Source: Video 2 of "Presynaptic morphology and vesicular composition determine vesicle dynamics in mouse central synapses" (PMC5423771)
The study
The authors grow giant calyceal synapses from mouse auditory brainstem neurons in primary culture, label synaptic vesicles with fluorescent markers, image them live by confocal microscopy, and track large numbers of them automatically to describe how they move.

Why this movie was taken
It is part of setting up the tracking method. The presynaptic neuron over-expresses cytosolic GFP, which fills the terminal (green). Vesicles carry a synaptotagmin-2 antibody tagged with the quantum dot Q655, taken up during spontaneous activity. The same kind of data is tracked with an autoregressive motion algorithm (red), meant to detect diffusive and directional movement, or a Brownian motion algorithm (blue), meant to detect non-directional diffusive movement. No drug or stimulation is mentioned. The file opens with a title card; the last frame is labelled "Merged" and shows red and blue spots together on the green terminal. Whether each algorithm is also shown alone is not known. The methods give single optical sections at 1–1.25 frames per second, about 36.5°C, with tracking on 30 s sequences; no clock or scale bar is visible in the two frames seen.

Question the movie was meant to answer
How do the vesicle tracks found by the two algorithms compare within the same terminal?

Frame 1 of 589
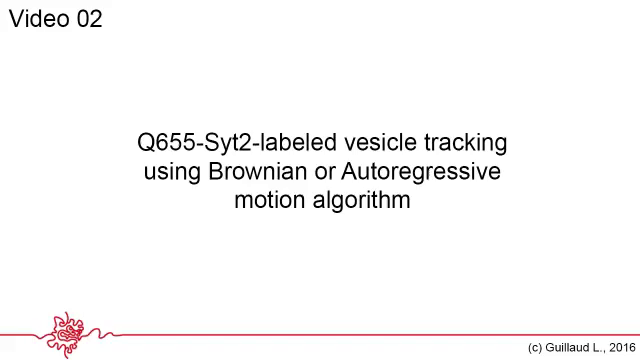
The system is a giant calyceal nerve terminal, grown in culture by mouse auditory brainstem neurons. Calyces of this kind relay sound timing in the brain, so they keep a large store of synaptic vesicles that fuse at release sites, are retrieved by endocytosis and refill with glutamate. Synaptotagmin-2 is the vesicle's calcium sensor for fast release. When a vesicle fuses, the sensor's lumenal end is briefly exposed outside the cell, so an antibody carrying quantum dot Q655 can bind it and be taken back inside. The label therefore marks vesicles that recycled during spontaneous activity, while cytosolic GFP fills the terminal and shows its boundaries.

From other work, many vesicles in resting terminals are held in clusters that depend on synapsin and only jitter; an actin scaffold has also been proposed, but blocking actin polymerization does not disperse the clusters (PMC8002314). Recycling vesicles that leave clusters in axons make active bouts of about 1 µm along actin, with free diffusion between them (PMC7578807). The experiment asks how such behaviours are captured by a Brownian model, which expects undirected steps, and an autoregressive model, which also allows persistent direction. With about a second between images, linking crowded vesicles is itself uncertain.

The terminal is not yet in view: this frame is a title card naming Q655-Syt2 vesicles and the two algorithms, so it gives no evidence about vesicle state or motion.

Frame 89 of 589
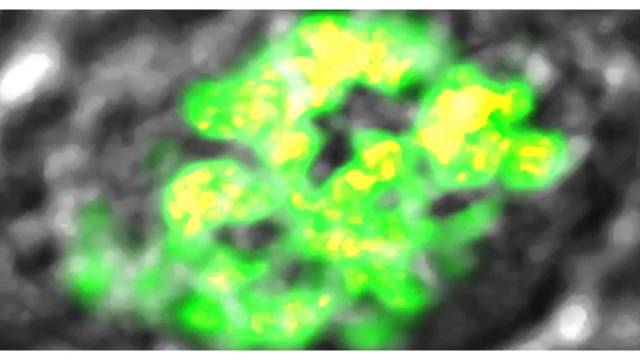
The nerve terminal now comes into view as a set of rounded swellings joined by narrower bridges, with its recycled vesicles packed unevenly among them. Cytosolic GFP outlines swellings that enclose unfilled gaps, probably places where the calyx leaves its target cell uncovered or leaves the optical section.

What is most likely the Q655-Syt2 signal overlaps the GFP as dense merged patches in several swellings and as separate small spots in others, while the faintest lobes on one flank have almost none. Vesicles are about 50 nm across, well below light resolution, so a patch probably holds many labelled vesicles, and perhaps some endosomes.

Patches like these would fit synapsin-dependent clusters, but uneven uptake during spontaneous release or lobe thickness in this section could also produce them. Crowding makes them the hardest places to link a vesicle between images. This single view shows where labelled vesicles sit, not how they move, and no tracks are identifiable yet.

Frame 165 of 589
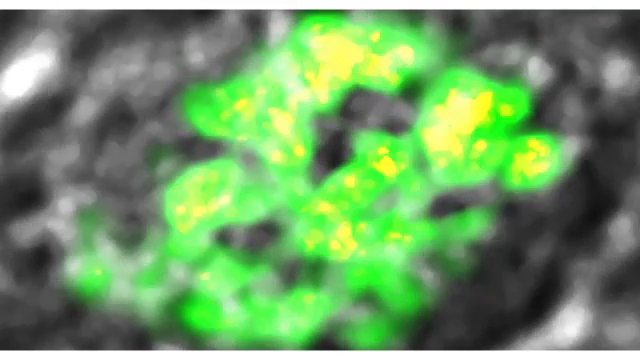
The terminal holds its shape while its visible recycled-vesicle label fades by about a third and is rearranged only at fine scale. The GFP-filled swellings and bridges keep their places, and the largest Q655-Syt2 clusters persist in the same two swellings, although their edges are redrawn between views. This fits a pool that stays together while individual vesicles shift locally, as expected if synapsin holds them loosely.

The fading is uneven: the extent of label falls by a fifth to a third in the two main swellings, by about half in the rounded swelling on the opposite side and by about 70% in the lower lobes. GFP in the dim outer lobes weakens too. Cytosolic GFP does not leave with vesicles, so a slow focus change, or bleaching of GFP, is more likely than vesicle loss alone. Release would not by itself erase the label, since a quantum dot stays fluorescent when exposed outside.

Short reversals sit on top of this trend. The patch reaching into a neighbouring lobe gives way to a small isolated spot, and the adjacent small swelling dims and then recovers, probably through vesicles crossing the thin optical section or quantum dots blinking. No single vesicle can be followed, so directed transport is not shown.

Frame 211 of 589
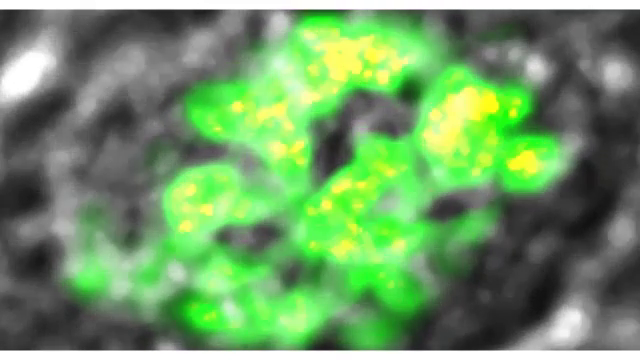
The terminal keeps the core of its recycled-vesicle pool in place, while label at the pool's thinner sites comes and goes and ends lower. In the largest swelling the core of the Q655-Syt2 cluster persists throughout and only its lower fringe is reshaped, which strengthens the earlier reading of a held-together pool with loose edges.

In the central lobe, a compact group beside the unfilled gap fades, returns, fades again, reappears and is weak at the end. Repeated return to about the same place suggests a favoured site, perhaps a small tethered cluster. With few labelled vesicles there, quantum-dot blinking or movement through the optical section would change the signal strongly, whereas a large cluster averages this out.

The rounded swelling on the opposite flank regains label to about three-quarters of its first extent, then thins to separate spots covering about a third, the least so far. Its sparseness is therefore partly reversible but keeps returning. Label over the whole terminal ends about 40% below the first view, with the GFP-filled area smaller by about a tenth, so a slow optical loss remains the simplest explanation and lasting vesicle departure cannot be judged. No spot traces a path between lobes, so directed transport remains unshown.

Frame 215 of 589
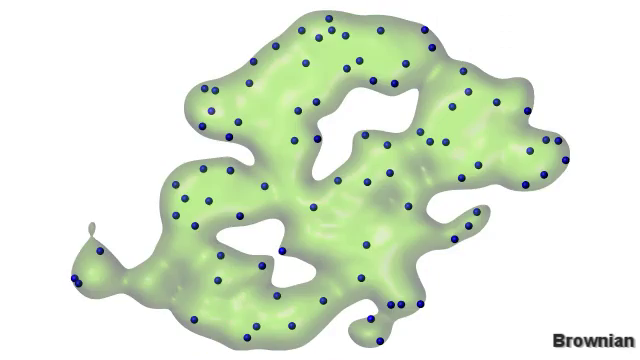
The same terminal now appears as a model: its GFP volume is a smoothed surface, and the Brownian algorithm places about 80 vesicle spots on it. The surface keeps the swellings, bridges and gaps, so the calyx itself has not changed.

Just before the switch, the display jumps back to the first image of the recording, so Q655-Syt2 label strengthens in every lobe at once. No vesicles arrived then. The contrast shows instead how much label had faded across about 29 successive images, which fits one 30 s sequence at about one image per second. The model also starts from the beginning of that sequence.

The spots are spread far more evenly than the label. The largest swelling, where label merges, carries only a modest number, while faint outer lobes and the thin side process also hold spots. Dense clusters probably contain many vesicles that cannot be separated, so spot number does not measure pool size. Dim vesicles or false detections could account for the outer spots. One view of positions shows no displacement, so diffusion itself is not yet demonstrated.

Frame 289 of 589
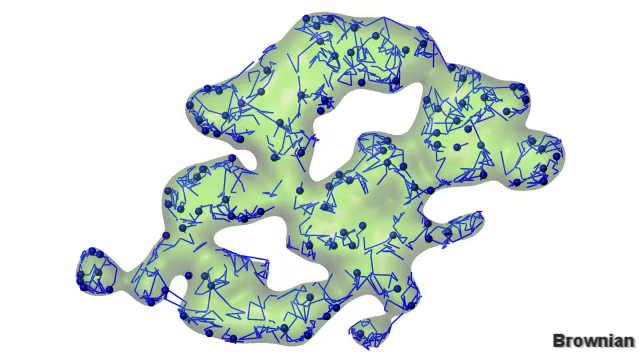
Recycled vesicles now show mainly short, local movement in the Brownian analysis. The tracks turn back on themselves and build up as zigzags within lobes, as expected for vesicles jostling in crowded cytoplasm or within loose synapsin-dependent clusters. Few tracks pass through the narrow bridges, and those in the small end lobe stay inside it, so lobe walls and necks may limit mixing over this period, although a model that prefers short undirected links would also favour this.

Many tracks have only a few steps. Vesicles leaving the section, blinking or missed links could each end them, and a model that expects undirected steps may also break up a directed run. The longer straight steps in the lobe beside the upper gap could therefore be fast moves or wrong links.

Two tracks cross a gap that opens in the GFP surface beside the end lobe's neighbour, so mislinking or a surface that shrinks as GFP signal fades is likely there: the surface loses about 8% of its area in this interval. The number of spots rises from about 80 to about 100. Links in the outer lobes do not prove that those spots are vesicles, because chance detections in a crowded lobe can also be joined.

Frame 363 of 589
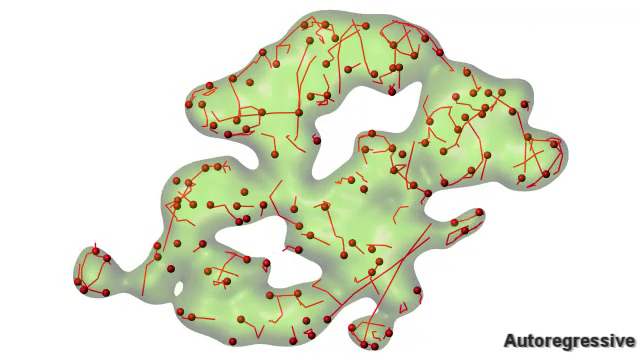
The same vesicle pool now yields longer, straighter paths because the tracking model has changed, not because the terminal has. To the end of the Brownian sequence, local zigzags first thicken, then level off and thin slightly as older steps disappear from the display. One longer Brownian link joins the round outermost lobe to the neighbouring projection, so that lobe is not fully closed. The autoregressive sequence then starts afresh on the same recording, with the GFP outline repeating image by image, so its sparser lines partly reflect fewer accumulated steps.

Within a few images, several vesicles gain long, fairly straight links along and across the upper lobe, which fits occasional motor-driven runs on actin or microtubules that the Brownian model may have broken up. Many others still have short or bent tracks, and those in the round outermost lobe so far loop inside it.

The longest links are the least secure: two cross much of the lower terminal, one leaving the GFP surface to reach the small lower lobe. A model favouring persistence can join different vesicles this way. The small lower lobe and the side process separate in the second half of the Brownian sequence and reconnect at the restart. The surface had shrunk by about a tenth by then, so fading GFP signal or focus change at thin necks explains this better than a break in the terminal.

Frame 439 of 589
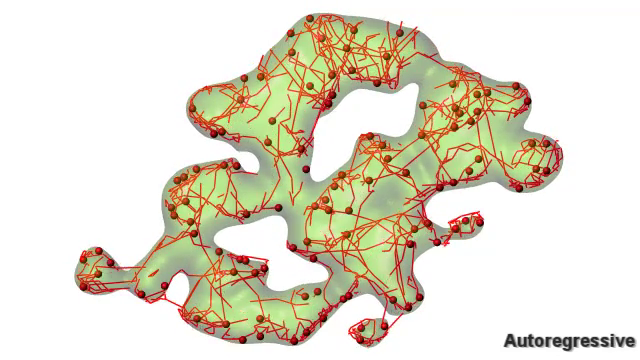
The terminal's recycled vesicles build two patterns under the autoregressive model: dense local tangles within lobes and straighter runs between neighbouring regions. Tangles thicken in the upper lobe, the round outermost lobe and the small end lobe, so many vesicles probably remain local. The end lobe is no longer closed, however: several straight links now pass through its neck into the neighbouring lobe, where the Brownian model drew none, and links also leave the round outermost lobe. Exchange through these necks therefore depends on how positions are joined.

Near-parallel paths gather along the central lobe's outer side and the lower rim. Motor transport along a shared actin or microtubule bundle could produce this, but so could repeated linking of different vesicles in a narrow strip. The central lobe's middle stays sparsely crossed until late, when straight links span it. The first long diagonals are gone by the end because older steps drop from the display after about 13 images, so the pattern reflects a recent window.

The gap by the end lobe's neighbour opens, the small lower lobe separates and the side process nearly does, just as in the Brownian sequence, because the same recording is being replayed. Tracks cross these breaks, so those links suggest out-of-focus necks or mislinking, not secure transport.

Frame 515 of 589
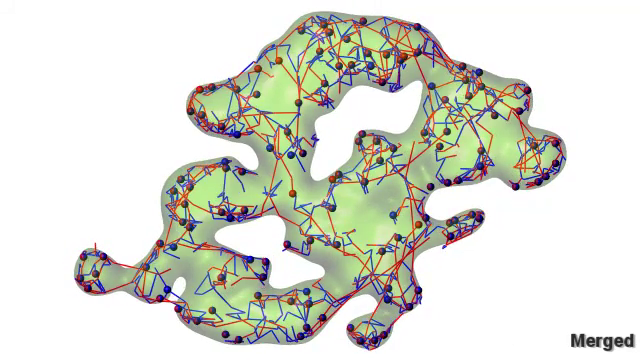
The same labelled vesicles now carry both models' tracks, and the two differ mainly in how positions are joined through time. The autoregressive sequence first runs out with its straight links still spanning the central lobe. The recording then restarts with the tracks cleared and both sets are drawn together. Most positions are shared: about four in five autoregressive spots coincide with a Brownian one in most images, while the Brownian set is the larger. Brownian links build mostly short zigzags within lobes, while autoregressive links add long, straight spans: down beside the upper gap, along the upper bridge, and across the lower terminal toward the side process.

In the side process both models give mostly local paths. In the end lobe the Brownian tracks stay inside, but autoregressive links again run through its neck, and others leave the round outermost lobe, so trapping by narrow necks is not supported equally by both models.

The long spans are where biology and method remain hardest to separate. They could be motor-driven runs that the Brownian model cuts, or different vesicles joined by a model favouring persistence. The lower diagonals again appear early with little Brownian counterpart, but this is a replay, so their return is not new evidence. Brownian tracks also include some longer steps beside the upper gap, so the models are not cleanly divided by behaviour.

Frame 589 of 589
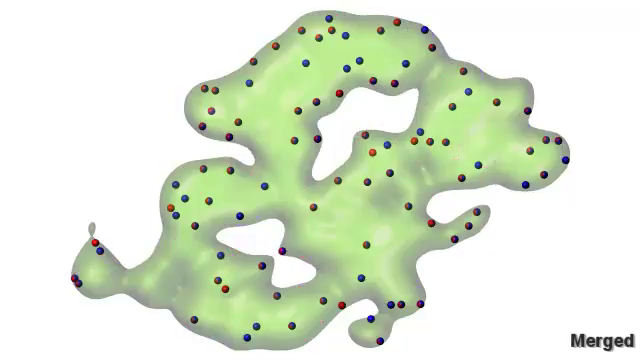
Through the end of the merged sequence, the terminal's recycled vesicles stay mostly local, with longer spans mainly in the autoregressive set. Both models build tight, overlapping tangles in the small projection of the central lobe beside the upper gap. This fits a favoured site there, but the two models share most detections, so they are not independent witnesses. The round outermost lobe, end lobe and side process also fill with local tangles, yet links from both models leave the round lobe and autoregressive links pass through the end lobe's neck.

The autoregressive set again shows straight spans, including one along the upper gap's edge and another bridging the small lower lobe after it detaches. The first may be a motor-driven run; the second could be passage through an out-of-focus neck or a wrong link. At matched images this model draws about three to four times as many long straight stretches as the Brownian one.

All tracks then vanish together and the lower lobe and side process reconnect, because the display has returned to the first image; vesicles have not stopped. In that image about 55 of 90 spots belong to both models, most of the rest to the Brownian one, perhaps because unlinked detections are dropped. Overall, local movement is supported by both models, whereas exchange between lobes and directed transport depend largely on the model used for linking.

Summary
Giant calyceal terminals recycle synaptic vesicles: fusion exposes synaptotagmin-2's lumenal end, and retrieval carries the quantum-dot antibody inside, so Q655-Syt2 marks recycled vesicles within GFP-filled cytosol. The movie has no clock, so times are frame numbers. It plays one recording of about 29 images, consistent with one 30 s sequence, four times: raw, Brownian, autoregressive and merged.

After the title card (1), the raw images (89–213) show a stable terminal of swellings joined by bridges. Large label clusters persist with changing edges, while sparser label fades and returns. This fits a loosely held, synapsin-dependent pool. The label's extent falls by about 40% and GFP weakens too, so slow focus change or bleaching is likelier than vesicle loss; its sudden recovery at 214 is only the recording restarting.

Brownian tracks (215–339) form mostly short zigzags within lobes. Autoregressive tracks (340–464) show local tangles plus longer, straighter spans. The merged sequence (465–589) shows largely shared spots but differently joined paths, and ends back at its first image. Vesicles therefore appear mainly local, with possible occasional motor-driven runs. No release was visible.

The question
The movie answers partly. Both algorithms find vesicles in the same lobes. In the first image they share about 55 of 90 spots, the Brownian set being larger (about 80 against 65); later, about four in five autoregressive spots have a Brownian partner. They differ in linking: Brownian tracks are mostly short and folded (289), whereas autoregressive tracks contain about three to four times as many long straight stretches at matched images (363, 439, 515). They also disagree about exchange: the end lobe looks closed to Brownian tracks (289), but autoregressive links pass through its neck (387–439). The division is not clean, since Brownian tracks include some long steps and autoregressive tracks many short ones. The movie cannot show which is more accurate: several long links cross breaks in the GFP surface, which shrinks by about a tenth in every replay, no track is verified against raw images, and no speeds are given. Tracks show only about the last 13 images, and repeats of one recording are not independent evidence.

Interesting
1. Label fades and returns in the central lobe's projection beside the upper gap (166–211), and both models build tangles there (289, 439, 588). It could be a small tethered cluster near a release site. Confidence is low, because blinking could mimic return and the models share detections. Test with an active-zone marker such as Bassoon, a non-blinking label and synapsin loss.

2. Many tracks in the end lobe and round outermost lobe turn back inside (289, 439), but autoregressive links cross the end lobe's neck and both models draw links out of the round lobe (320, 387). Narrow necks could slow mixing without sealing local pools. Confidence is low to moderate for local movement, low for the neck as its cause. Test by photoactivating vesicles in one lobe and measuring escape against neck width, with and without actin disruption.

3. Near-parallel autoregressive paths gather along the central lobe's outer side and lower rim (439). They could follow a cytoskeletal bundle beneath the membrane; in axons, recycling vesicles move in short actin-dependent bouts (PMC7578807). Confidence is low, as mislinking in narrow strips would look similar. Test with faster volumetric imaging of sparsely labelled vesicles alongside microtubule and actin markers, then nocodazole or latrunculin.

